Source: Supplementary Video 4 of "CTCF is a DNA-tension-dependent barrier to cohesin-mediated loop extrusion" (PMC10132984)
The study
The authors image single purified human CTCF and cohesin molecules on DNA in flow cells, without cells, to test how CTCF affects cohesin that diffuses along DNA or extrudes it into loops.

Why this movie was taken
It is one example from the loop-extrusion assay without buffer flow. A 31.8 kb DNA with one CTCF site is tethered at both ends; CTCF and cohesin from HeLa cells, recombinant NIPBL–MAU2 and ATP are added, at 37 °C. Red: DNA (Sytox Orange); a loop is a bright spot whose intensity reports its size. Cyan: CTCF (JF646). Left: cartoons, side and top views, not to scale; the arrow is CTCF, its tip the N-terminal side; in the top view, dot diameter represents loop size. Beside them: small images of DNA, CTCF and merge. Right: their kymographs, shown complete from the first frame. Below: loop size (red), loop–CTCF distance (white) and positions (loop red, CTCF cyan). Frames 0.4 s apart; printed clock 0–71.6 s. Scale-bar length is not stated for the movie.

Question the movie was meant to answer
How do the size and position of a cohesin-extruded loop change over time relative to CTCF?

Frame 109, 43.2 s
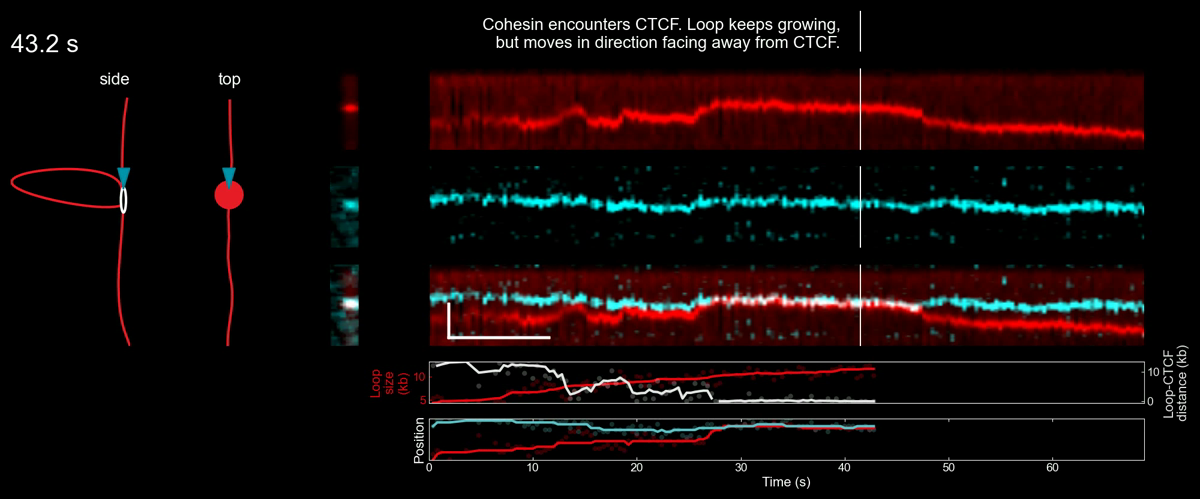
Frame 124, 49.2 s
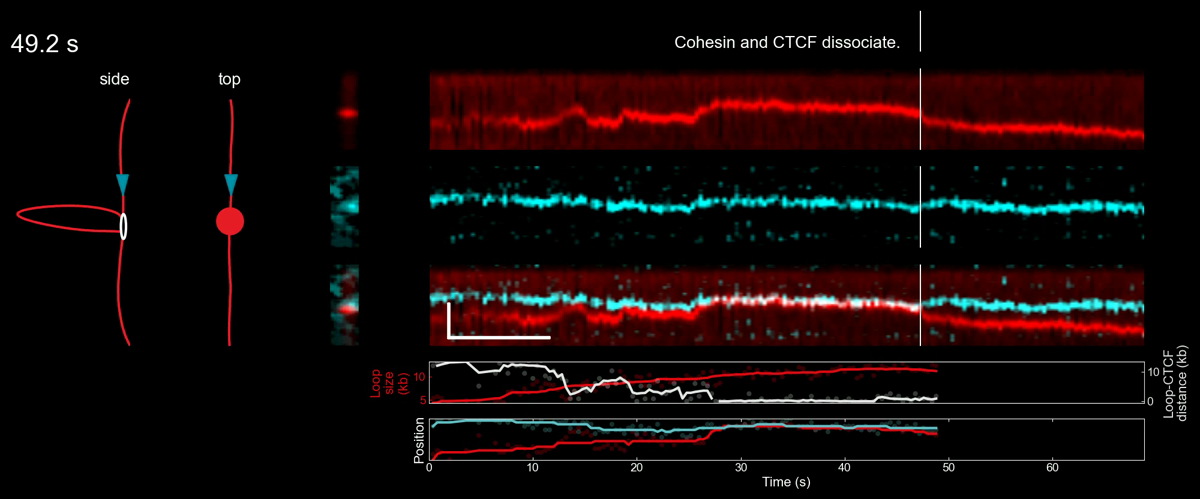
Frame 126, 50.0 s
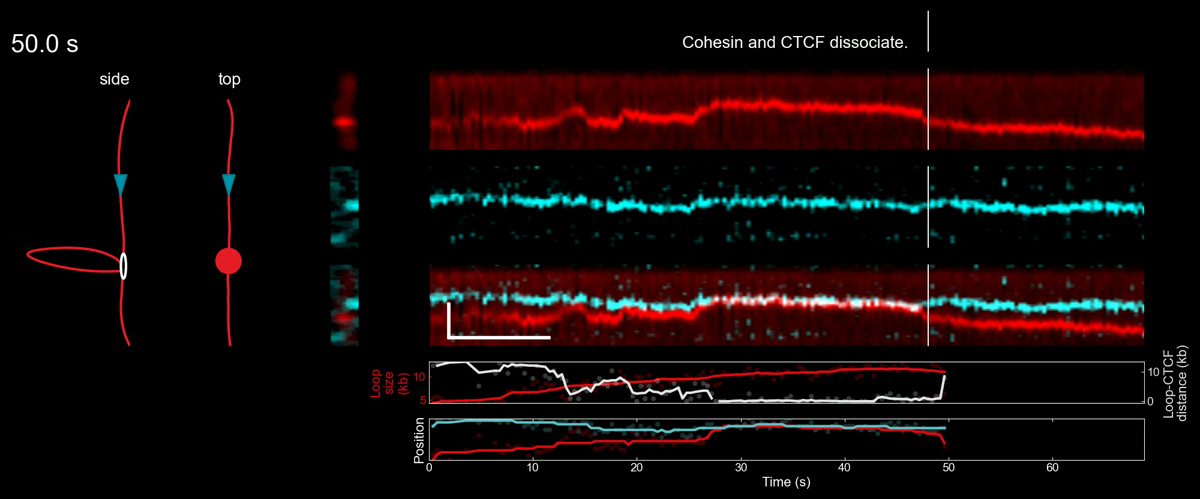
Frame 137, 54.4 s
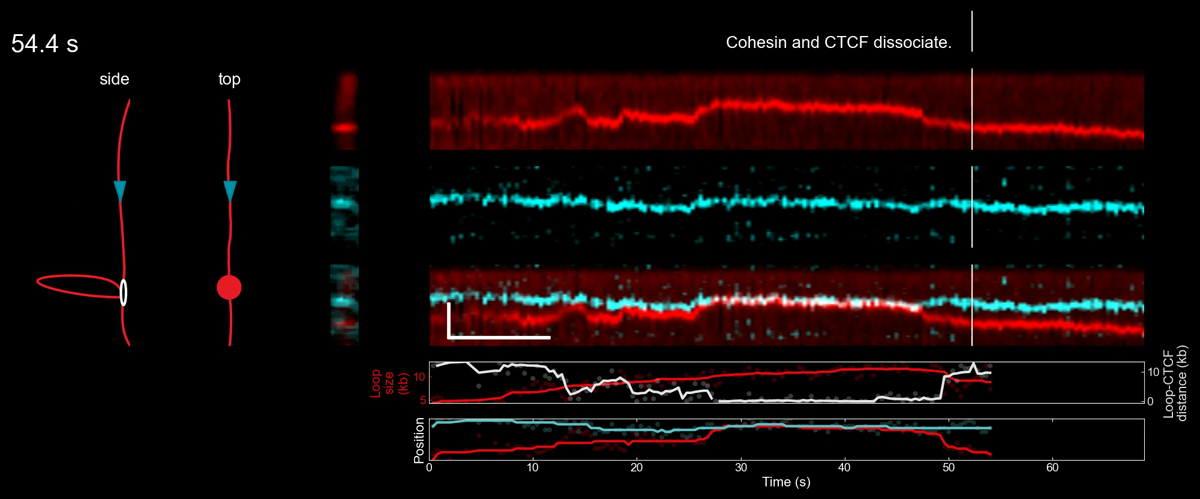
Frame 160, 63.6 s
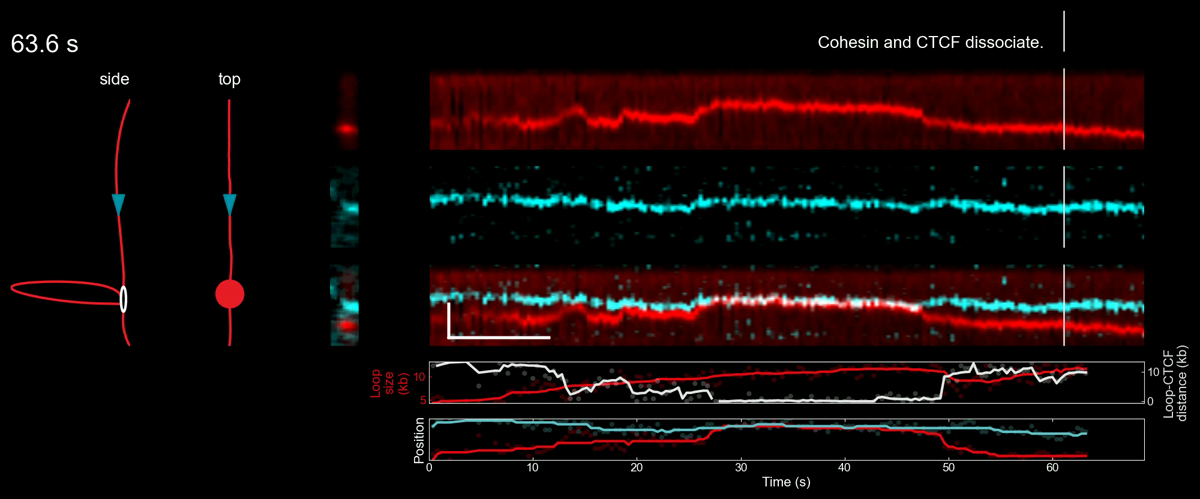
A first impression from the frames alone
The loop loses several kilobases as cohesin leaves CTCF, and CTCF recoils. Seen: after about 20 s of overlap, the loop jumps away on CTCF's N-terminal side between 49.2 and 49.6 s. Its DNA signal falls by about a third within one 0.4-s frame, with size points going from about 12 to 6-8 kb, and CTCF moves back toward its own tether. The loss coincides with separation, not with arrival. Established: this is faster than cohesin's reeling at about 1 kb/s. Inference: contact with CTCF may hold the loop base closed under load, so breaking it lets DNA slip. The reverse order is equally open: a slip inside cohesin could come first and pull it off CTCF. The CTCF recoil alone does not prove a broken mechanical contact, because DNA returned from the loop lowers tension and should move CTCF the same way.

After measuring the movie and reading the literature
DNA loop shrinks as cohesin leaves CTCF
In one filmed molecule, a DNA loop lost about two-fifths of its DNA within 0.4 s as cohesin left the boundary protein CTCF, a kind of loss the source paper already measured in dozens of events.

Limits first. The cause cannot be tested in these movies: slip and separation fall within one 0.4 s frame, there is no CTCF without its N-terminal segment, and slip rates at matched tension without CTCF were not available. The arm-by-arm result rests on one molecule.

What is seen: in 1 of 1 release in this movie, the loop loses DNA as cohesin leaves CTCF. Normalised to total DNA in each frame, it holds 11.7±0.3 kb over frames 117-124, 6.3 kb in frame 125 (49.6 s), then 7.1±0.4 kb. The one-frame drop is the largest of 155. The spot does not blur, and no dimming comes first: the loop is growing as the far arm is reeled in.

Where the DNA goes is less certain. Over 3 s windows the stretch between CTCF and cohesin gains 4.8 kb and the other arms hardly change. At the step itself the gain is 3.0 kb there and 2.2±1.0 kb below the loop. Release toward CTCF is therefore the larger part, not proven to be the whole. CTCF drifts back over about 3 s at constant sequence position and then returns. A uniform-tension estimate predicts a larger shift than seen, so the recoil does not show a broken bond, though that estimate is about 5 px off before release.

Does CTCF hold the loop closed? Not shown. Loops also shrink without leaving CTCF: before arrival in this movie, near 87 s in Video 2, and in Extended Data Fig. 4b. These are imperfect comparisons; the first is slower and mostly recovers, to a sustained loss of 1.8 kb. In the other movies, 3 of 3 caption-confirmed releases fell in size, 2 of 3 clearly. Against a special link, Video 5 has equally large apparent drops away from its release, partly tracker noise.

The paper already reports this. Fig. 3a plots this molecule with the fall at 49 s, and Extended Data Fig. 9c appears to show the same event. The text gives single-frame losses averaging 35%, similar frequency at gold-particle roadblocks, and leaves slippage versus reversal open. The Supplementary Note describes measuring 'slippage events'. Several loop-assay figures (Fig. 2, Extended Data Figs. 5, 6, 8, 10) were not opened.

The first reader saw the loss correctly and was right to leave the order open and doubt the recoil. The clamp idea is untested. What may remain new, the one-sided budget and the elastic recoil, is a small n = 1 addition.

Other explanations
(1) Spontaneous slip comes first and pulls the loop away (order 0.4). For: before arrival at CTCF in the same movie (frames 68-73) the loop falls from 10.8±0.4 to 7.8±0.8 kb while the far arm gains about 5 kb; Video 2 near 87 s drops about 3 kb while CTCF stays with the loop; Extended Data Fig. 4b shows drops with small loop-CTCF distance. Against: the pre-arrival loss is spread over about 6 frames, recovers to 9.0±0.25 kb (sustained loss only 1.8 kb), and the DNA moved partly from the near arm as well; the Video 2 tracks have outliers there. So it is not a matched control for a 5 kb one-frame loss. (2) Contact breaks first, then DNA slips (order 0.35). For: coincidence; N-terminal releases are step-wise in 63% (n=43) versus 9% (n=11) C-terminal. Against: the paper finds shrinkage at gold-particle roadblocks at similar frequency. (3) Reverse motor action. Against here: the step exceeds 10 kb/s versus about 0.5-1 kb/s extrusion; the paper's gradual cases remain open. (4) Defocus or display artefact (0.03). Against: normalisation, unchanged width, lasting position shift. (5) Translocation with a constant loop. Against: loop fraction falls. But far-arm reeling follows the step, so later separation is part translocation.

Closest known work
Nearest, opened: PMC10132984, the source paper; same molecule, size, timing and a roadblock comparison. Left over: a per-arm DNA budget and the elastic reading of CTCF recoil, n = 1. PMC12358912 (opened by keyword): model in which a second DNA site keeps newly extruded DNA from slipping; no CTCF release in the passages seen. It cites Barth et al., Cell 2025, on direction switching, which I could not find in the open collection and did not read; it may report arm-resolved slips. PMC13370939 (opened by keyword): simulation preprint citing experimental slipping phases. PMC12699295 (opened by keyword): CTCF zinc-finger dynamics; the passages returned have no loop shrinkage. PMC10199080: abstract only.

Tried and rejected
Defocus (width unchanged). Printed kymograph alone (near display maximum). Recoil as proof of a broken bond (lower tension suffices). One-frame CTCF recoil (ordinary in the noise). Automatic drop ranking in other movies: contaminated by tracker jumps, and it finds drops as large as releases elsewhere, e.g. -3.6 kb at 52 s in Video 5 while the loop sits at CTCF. Cursor detection failed.

